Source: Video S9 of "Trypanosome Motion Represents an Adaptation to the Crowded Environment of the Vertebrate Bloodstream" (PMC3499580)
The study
The authors film wild-type bloodstream-form Trypanosoma brucei brucei (strain 427), a single-celled blood parasite with one flagellum, in media and surroundings of different viscosity and crowding, to study how it swims.

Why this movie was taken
Regular arrays of inert PDMS pillars (about 20 µm high) stand in for the crowding by blood cells. It is a composite. A, B: live cells surface-labelled with the fluorescent dye AMCA-sulfo-NHS, in arrays with 4 µm spacing, high-speed camera (A is labelled 400 fps; B scale bar 10 µm). C: transmitted light, pillars of 10 and 12 µm; left 10x slowed, right real time. D: fluorescent trypanosomes (yellow) traced among pillars (red outlines), with an inset of the fluorescence recording. E: maximum intensity projection (left) and selected stills from a 400 fps series, 4 µm spacing; x marks pillar positions; scale bar 5 µm. F: drawing of the set-up. Colours are display colours. No running clock is visible in the two frames checked; playback speed in A, B and D is not stated.

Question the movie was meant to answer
How do trypanosomes move among pillars, and how are the cell body and flagellum positioned relative to them?

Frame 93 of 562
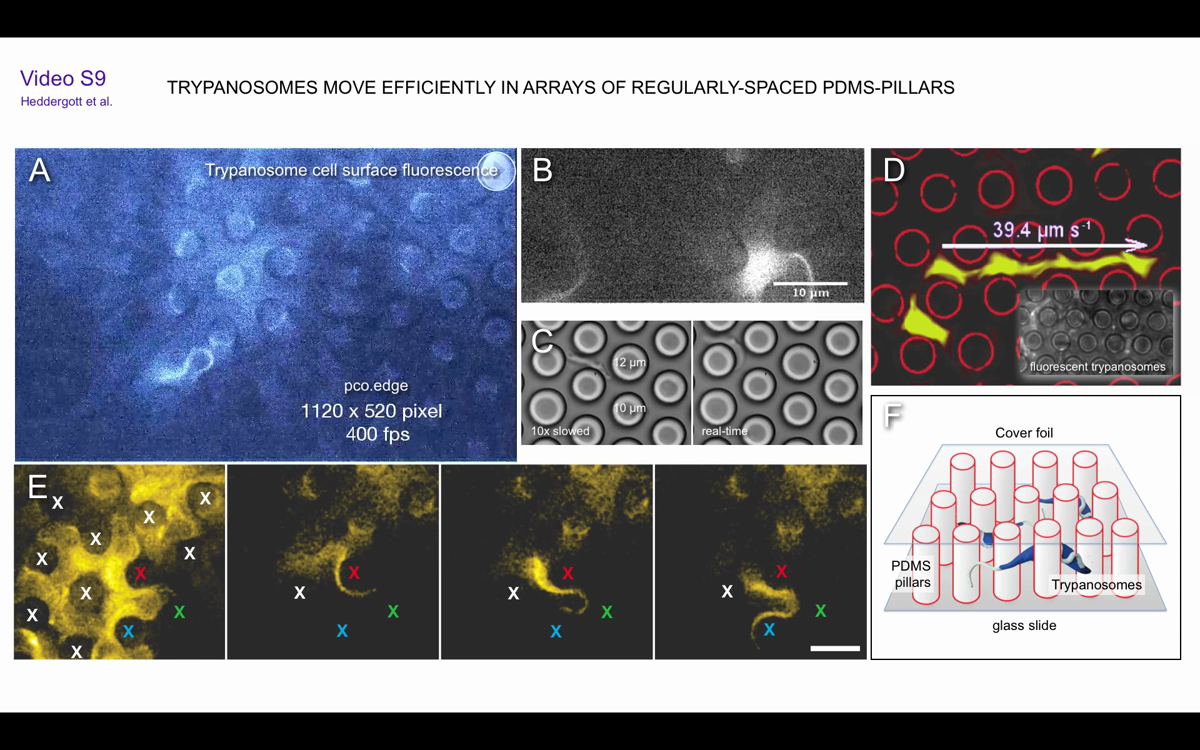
The system is a bloodstream-form trypanosome, a slender cell whose single flagellum arises near the posterior end, runs attached along the body, and ends in a free anterior tip. From other work, dynein-driven bending waves normally travel from tip to base, so the cell swims flagellum-first [PMC4640498, PMC4752354]; because the flagellum is attached, each wave also bends and rotates the body, which a subpellicular microtubule corset keeps elastic. AMCA-sulfo-NHS binds amines on exposed surface proteins, probably mostly the dense VSG coat, so it outlines body and flagellum together. The pillars mimic blood cells mechanically but are fixed, so the experiment asks whether crowding hinders the wave or gives it something to push against.

Here, a cell in A lies between pillars with its thick body in a gap and its thin end apparently curved around a neighbouring pillar, although pillars also glow as rings from scattered light. In B, a thin arc, probably the anterior flagellar end, extends from a bright, blurred body. C's slowed view shows a whole unlabelled trypanosome stretched obliquely through the gap between two neighbouring pillars. The stills in E show the thin end hooked around one pillar, then the body in the gap, then a hook at another pillar. D's trace gives 39.4 µm/s, but this single frame cannot itself show beating or propulsion.

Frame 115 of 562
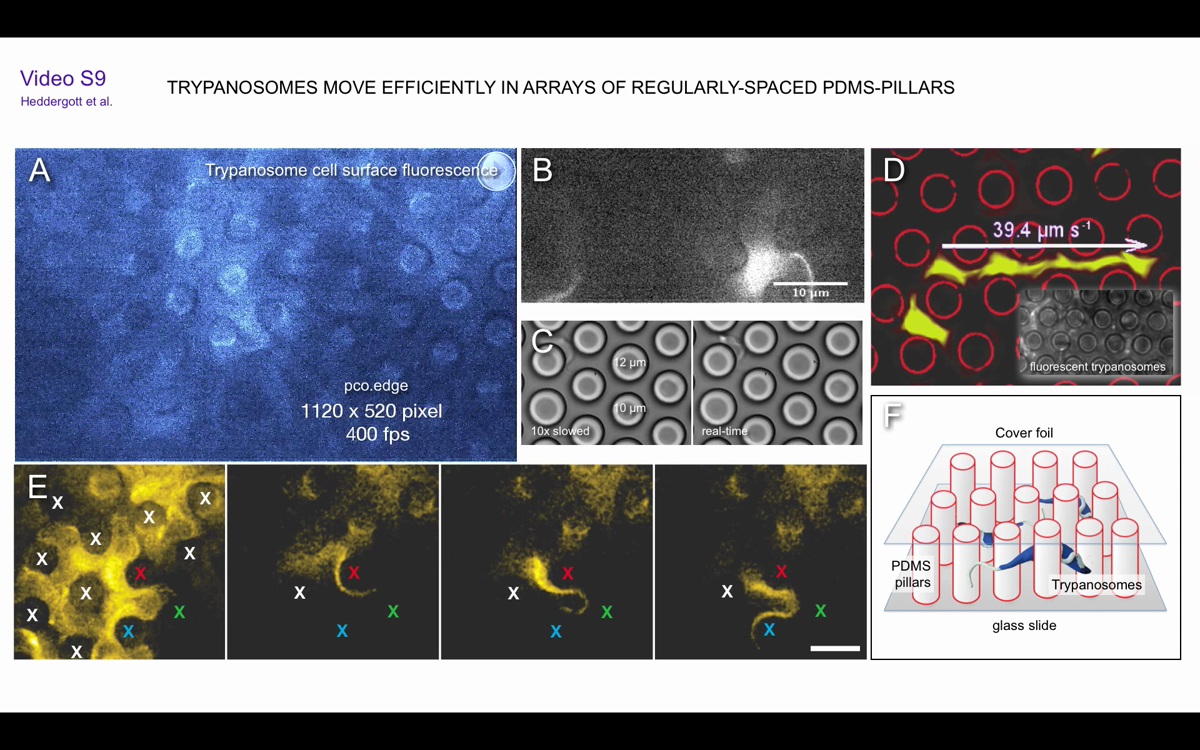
The recording starts here rather than continuing from the earlier pose. The opening picture was held unchanged until all the live panels changed at once, so the difference between the two poses of the cell in A is a cut and says nothing about whether it swam or tilted. At this start, the gaps where the cell lay hold only a faint haze, probably labelled cell lying above or below the focal plane within the roughly 20 µm depth. A short bright arc on one pillar and a diffuse wedge beside it may be part of another cell or its light scattered by pillars. The pillars stand where they did, as fixed obstacles should.

In B, the bright body keeps its dimpled edge, probably set by a pillar, and its thin arc is the same in both pictures, so nothing here shows it bending. A second cell's faint, curved thin end reaches in from the opposite edge. In C, both views show an unlabelled trypanosome curved around a pillar near the edge of the array, so a cell can fit its body to a pillar in these gaps.

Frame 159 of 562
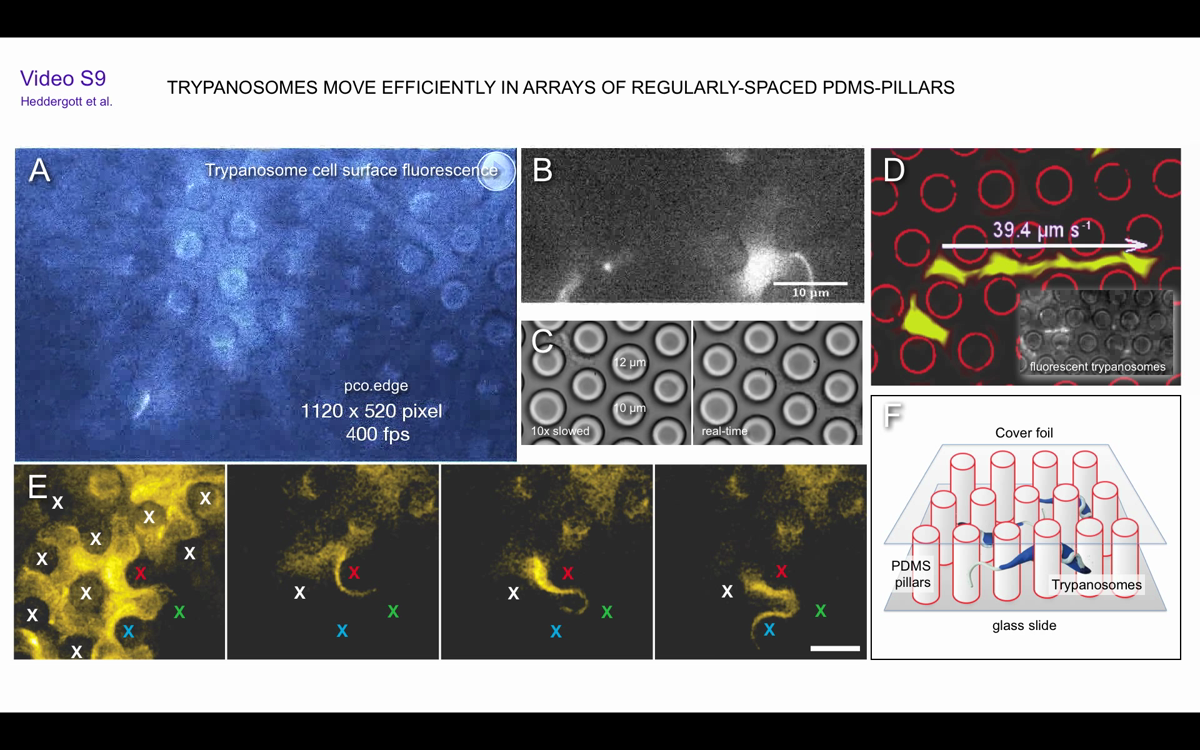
A trypanosome in C's real-time view swims right through the array. It starts curved around a pillar near one edge, straightens into the first gap, bends one way and then the other as it passes neighbouring pillars, and reaches the opposite edge after about 36 frames, having covered roughly 55 µm on the scale of the 12 µm pillar. Its thin end probably leads. The elastic body takes a new curve in each gap and is not visibly held up, so here the gaps allow sustained travel. The slowed view shows the same cell still in the first gap.

A second cell in B, its body mostly outside the view, actively bends its thin end, probably the anterior flagellum, through the space between pillars. A short arc unfolds into an S, straightens into a long upward sweep, then drops from view except for a stretch near the body and a bright spot. That spot is probably a flagellar segment turned along the optical axis, suggesting three-dimensional bending, as known for cells that rotate while swimming. A similar spot about 30 frames earlier is consistent with a repeating beat, but one recurrence cannot establish its frequency. The other cell's arc stays fixed; it could be a held flagellum or light along a pillar edge.

In A, a slender labelled structure appears several pillars away from the earlier wedge and shifts between poses. It may be another cell coming into focus, so I cannot call this one cell's track.

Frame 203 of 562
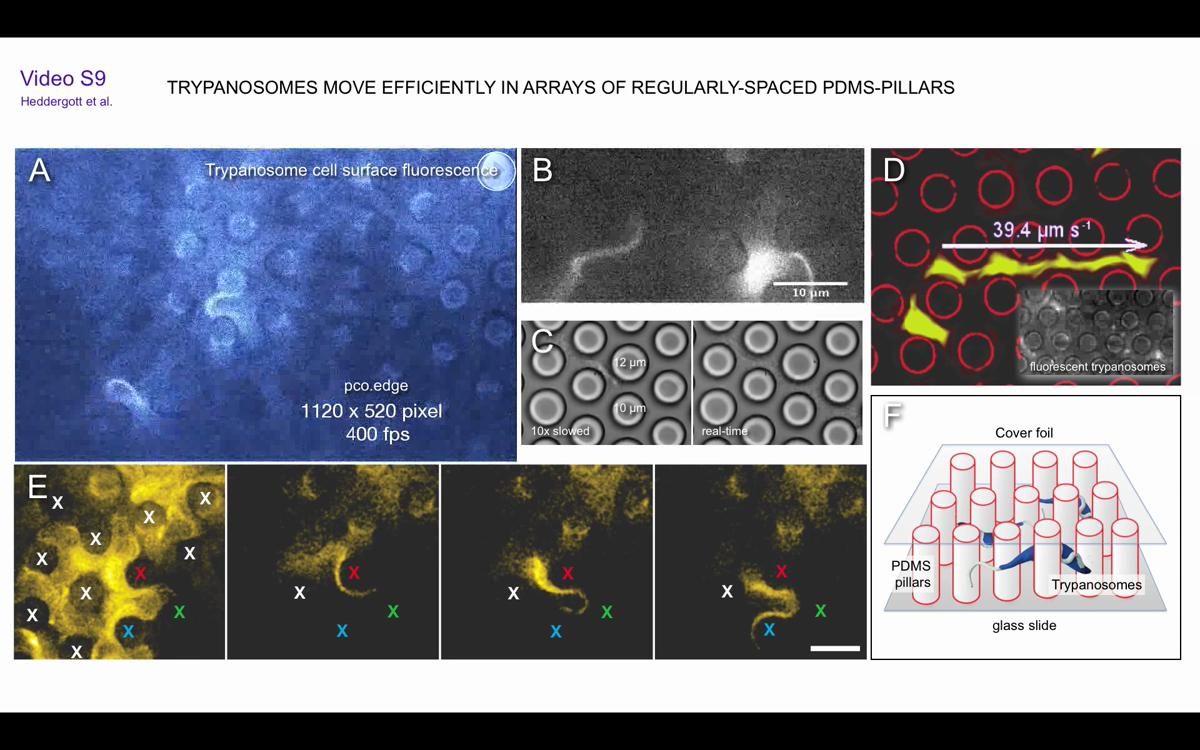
Two trypanosomes in A now show how the beating flagellum and elastic body bend together among pillars. The lower cell goes from a short streak to haze, then a cup-shaped loop, before unfolding into an S with a thin, probably anterior, end and a thicker body. The thin end then tightens into a hook and opens into a broader arch. It does this within about one pillar spacing, so here beating brings reorientation rather than clear net travel. The broadening could be a bend passing from tip toward body, but the poses are too widely spaced to prove wave direction.

Near the centre, patchy label resolves into a sharp S whose opposing curves follow two adjacent pillars. This cell probably fits its bends to the gaps, where pillars could give the wave something to push against, although contact force is not visible. Two cells visible together support not joining A's positions into one track.

In B, the left cell's thin end again shortens to a spot and re-extends as an S, strengthening the case for repeated three-dimensional beating; the other cell's arc still barely changes.

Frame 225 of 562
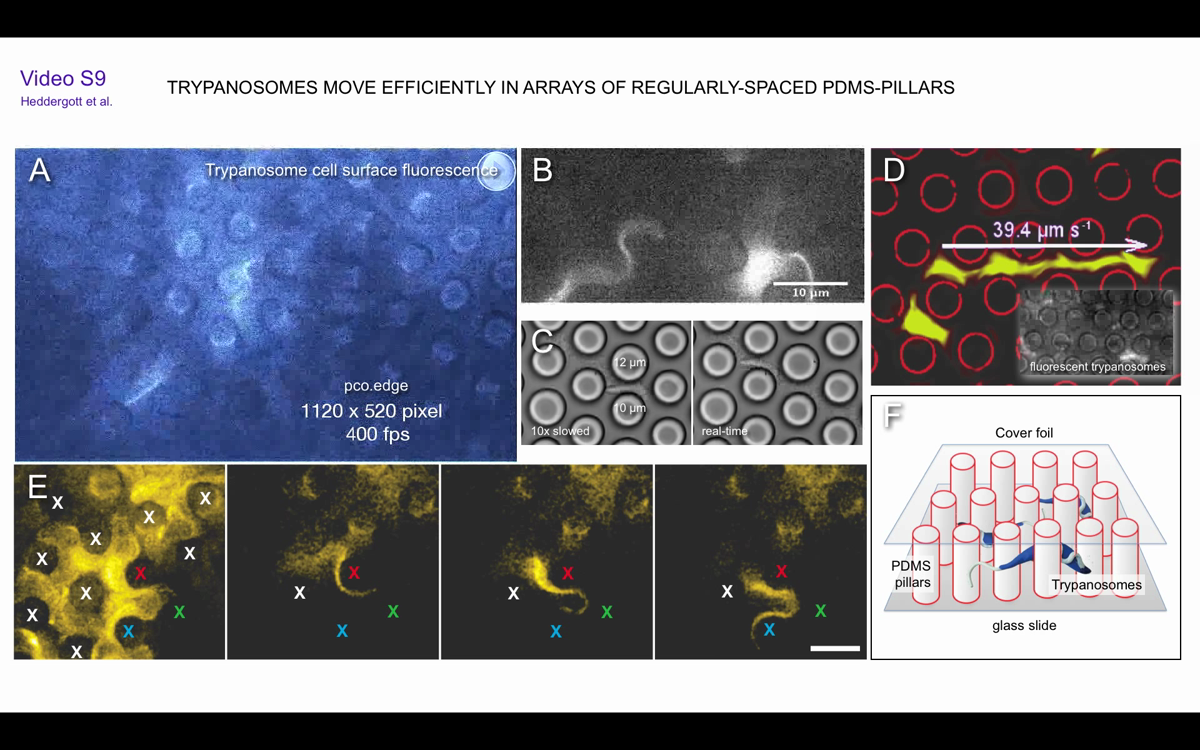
The lower trypanosome in A is repeating its bending sequence, which suggests a cyclic flagellar beat that keeps turning the elastic body. Its arch collapses into a streak, deepens into a cup with the bend on the opposite side, unfolds into an S with a thin end, then straightens roughly at right angles to its starting axis. Cup followed by S also occurred in the previous interval, but the cell remains within about one pillar spacing, so the beat again reorients it more than it transports it. The foreshortened streaks probably reflect rolling or tilting.

The central cell's S loosens, and a thin process then runs along the side of the central pillar and hooks into the next gap, toward the upper-right neighbour. It is probably threading its thin end through that gap; a focus change along a stationary cell could look similar.

C's slowed view shows the travelling trypanosome turning from an oblique gap into the next one and lying across the space between the labelled 12 and 10 µm pillars. Its advance there is gradual and bends with the gaps. In B, the left cell's thin end arches, straightens upright and hooks over again, while the other cell's arc stays fixed.

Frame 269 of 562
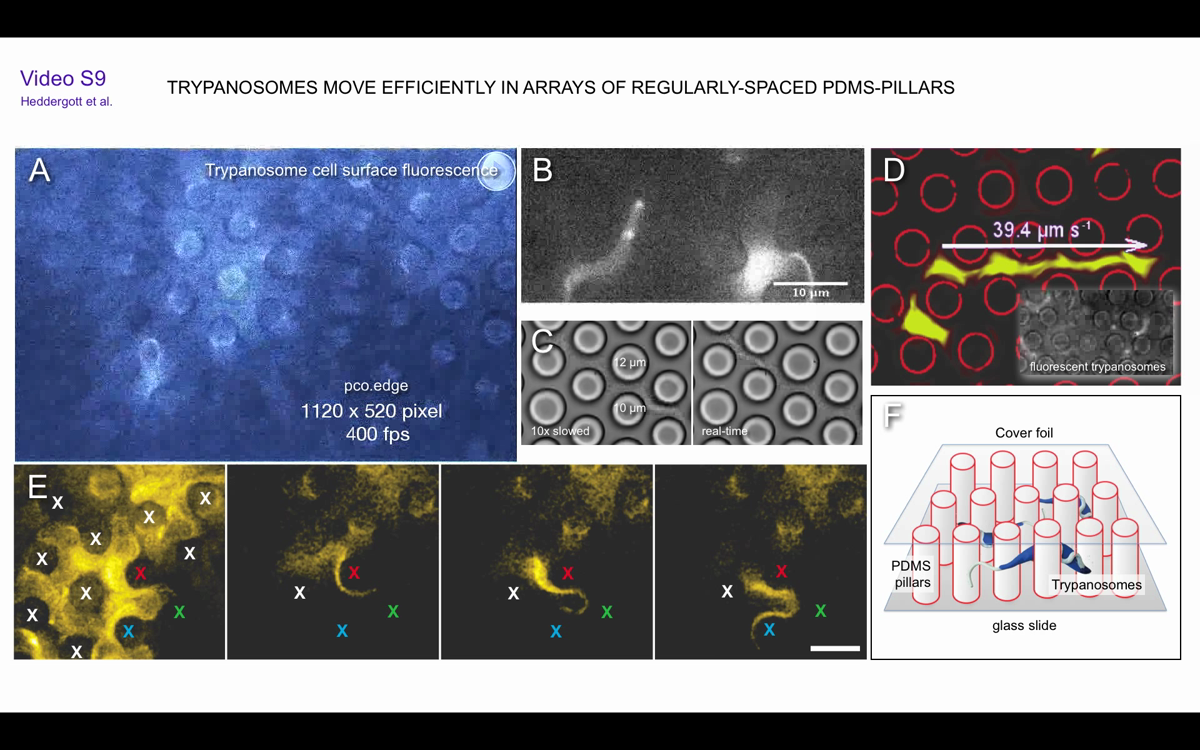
The left trypanosome in B now gives the clearest sign of a bend travelling along the cell. Its thin end first flattens, then curls into a hook; the curved region shifts steadily back toward the thick body while the thin end swings out and straightens upright. The bend can be followed continuously from one frame to the next, which fits a dynein-driven tip-to-base wave, the direction known to pull cells flagellum-first. The bright spots on the upright end again suggest segments turned along the optical axis. The other cell's arc stays fixed.

In C's slowed view, the trypanosome slips through the gap between the labelled 10 and 12 µm pillars, bends around the 10 µm pillar and emerges beyond it, so bending need not trap cells there.

In A, the lower cell's streak dissolves into haze, then sharpens into a closed loop near its former place, probably reorienting again. The central cell's thin process swings out of the upper-right gap, points straight across the gap beside the central pillar, then curls and bends upward before it blurs. This is an active sweep of the flagellar end from gap to gap, and the ring left on the pillar is probably scattered light.

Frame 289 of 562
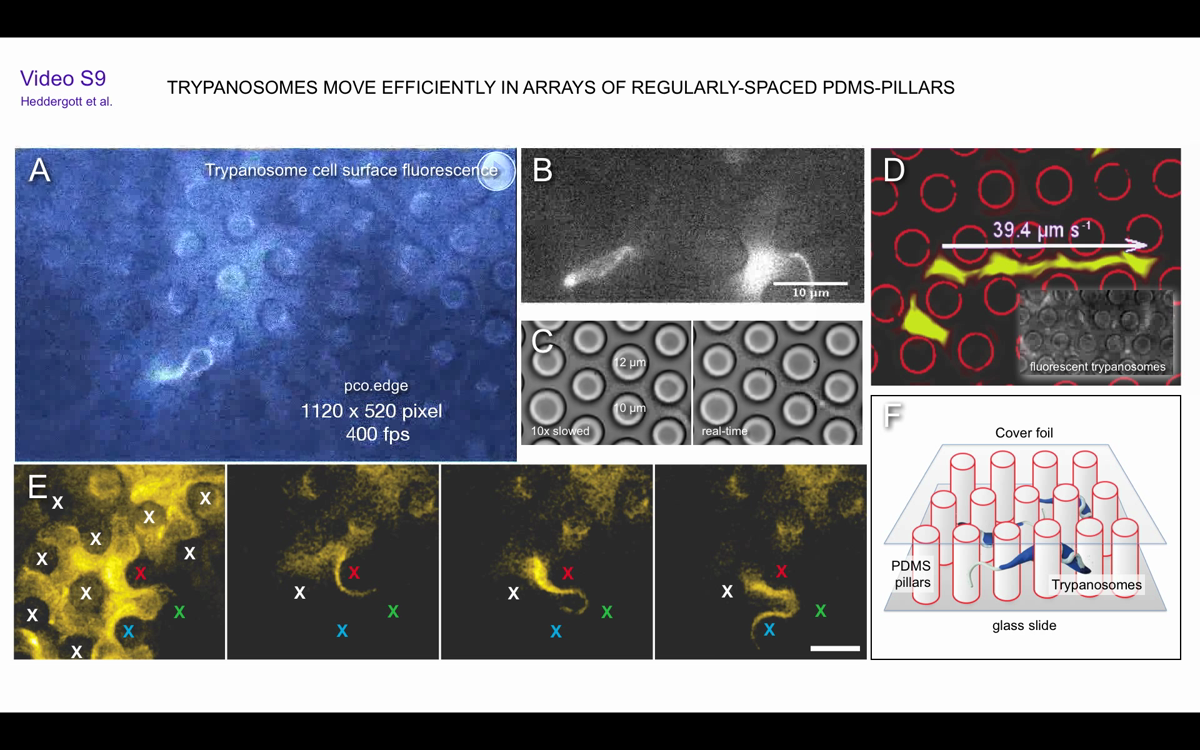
The lower trypanosome in A now shows its most readable bending cycle. The thin, probably anterior, end starts as a closed loop above the thick body, opens into a cup beside it, then extends as a smooth S whose tip reaches the edge of the next pillar. There the tip curls over and closes into a new loop, now pointing obliquely toward that pillar. The new bend appears first at the tip, which fits tip-to-base beating, though its passage to the body is not yet shown. Meanwhile the thick body shifts by only a few micrometres, so the flagellum enters the new gap ahead of it. The pillar may help turn the tip, but contact cannot be confirmed.

In B, the left cell draws its rear end into view. Its thin end leans over and shortens, the body becomes a broad, double-edged shape, and the part that ran off the edge pulls in and ends in a bright, blunt rear. The cell has therefore moved into the open space with its thin end in front, rather than only beating in place. The other cell's arc stays unchanged.

Beside A's central pillar, light creeps along the facing edge of the upper-right neighbour and ends as a brief spot, probably the central cell's thin end reaching there, while the central ring persists as scattered light.

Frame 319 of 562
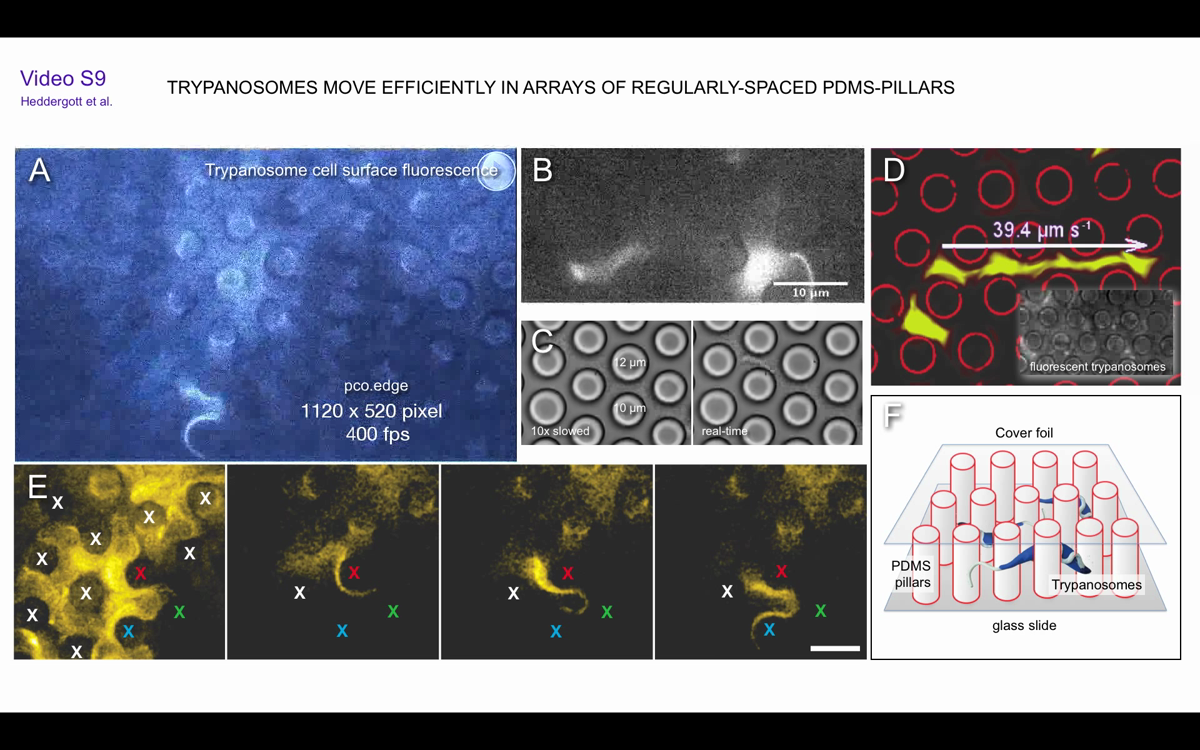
The lower trypanosome in A now turns its beat into progress, advancing flagellum-first into the next gap. Its tip loop opens and swings down into a long arc, the thin end re-curls and closes into a loop, and then the thick body follows around the pillar while the thin end reaches on around another with opposite curvature. The cell's centre shifts by about 5 µm, most of one pillar-to-pillar distance. The curl begins at the tip, and the cell later bends nearer its body, which strengthens the case for a tip-to-base wave. My earlier view that beating mainly reorients this cell applied only to those intervals. Pillars probably resist sideways slip and help convert bending into thrust, though contact remains unseen. The loop's brief standstill is a held image in A, since B keeps moving, so it is not a pause in beating.

E's three stills are these poses in this order: the arc around one pillar, the body with its loop, and the body following as the thin end hooks around the next pillar. E therefore shows this passage.

In B, the left cell's front end unfolds upright, shortens, stretches into a wave and blurs, while its bright rear end creeps 1–2 µm after it; the other cell's arc is unchanged.

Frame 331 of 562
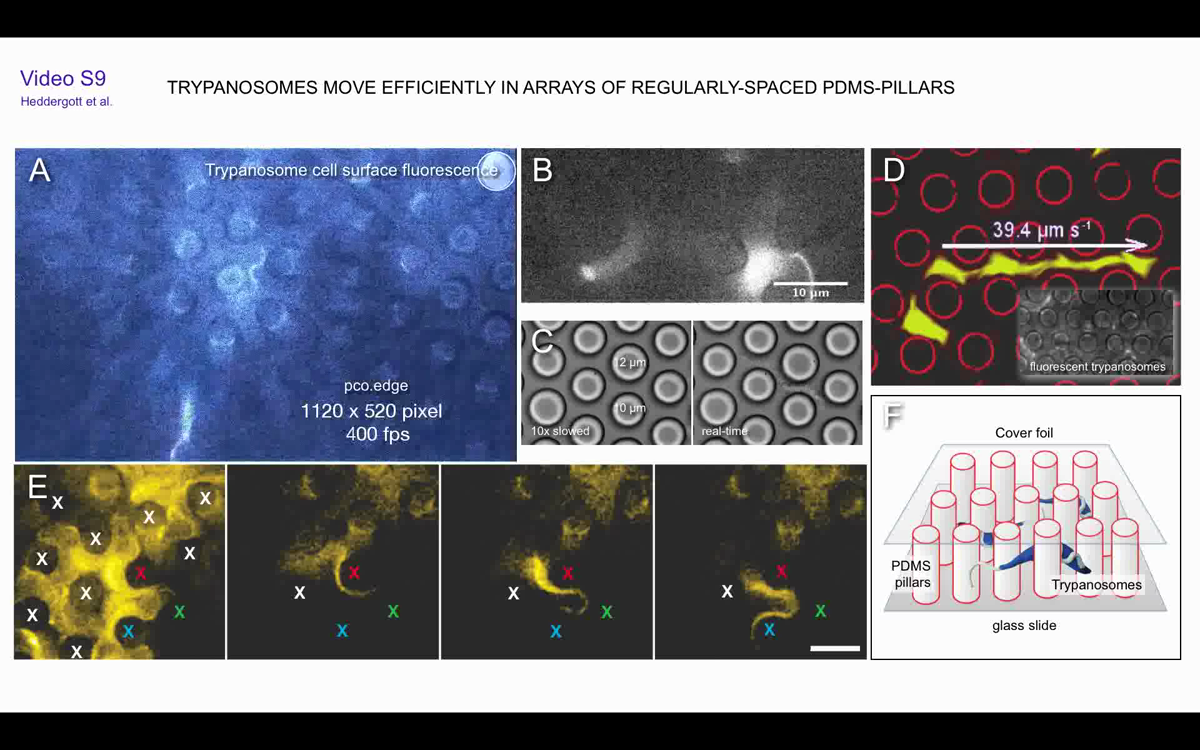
The lower trypanosome in A finishes its turn by drawing the thick body into line behind the flagellum. The hooked anterior end opens first, while the sharp body bend shifts rearward and flattens. The oblique rear part then swings in, until the cell forms a nearly straight streak along the new gap, its thin end near the edge of view. This rearward passage of the bend supports a tip-to-base wave. The elastic microtubule corset probably helps the body recoil, and the pillars may guide it, although rolling could also make a curved cell look straight.

Beside the central pillar, a thin process, probably a flagellar end, comes into view along the upper-right neighbour, straightens across the gap, then buckles into an S and a hook. The ring may still be scattered light, but a beating cell is clearly beside it, so the central cell probably never left and had only tilted out of focus.

In B, the left cell's blurred front end fades and arches out again ahead of its bright, blunt rear end, which moves on by another 1–2 µm; the other arc is unchanged.

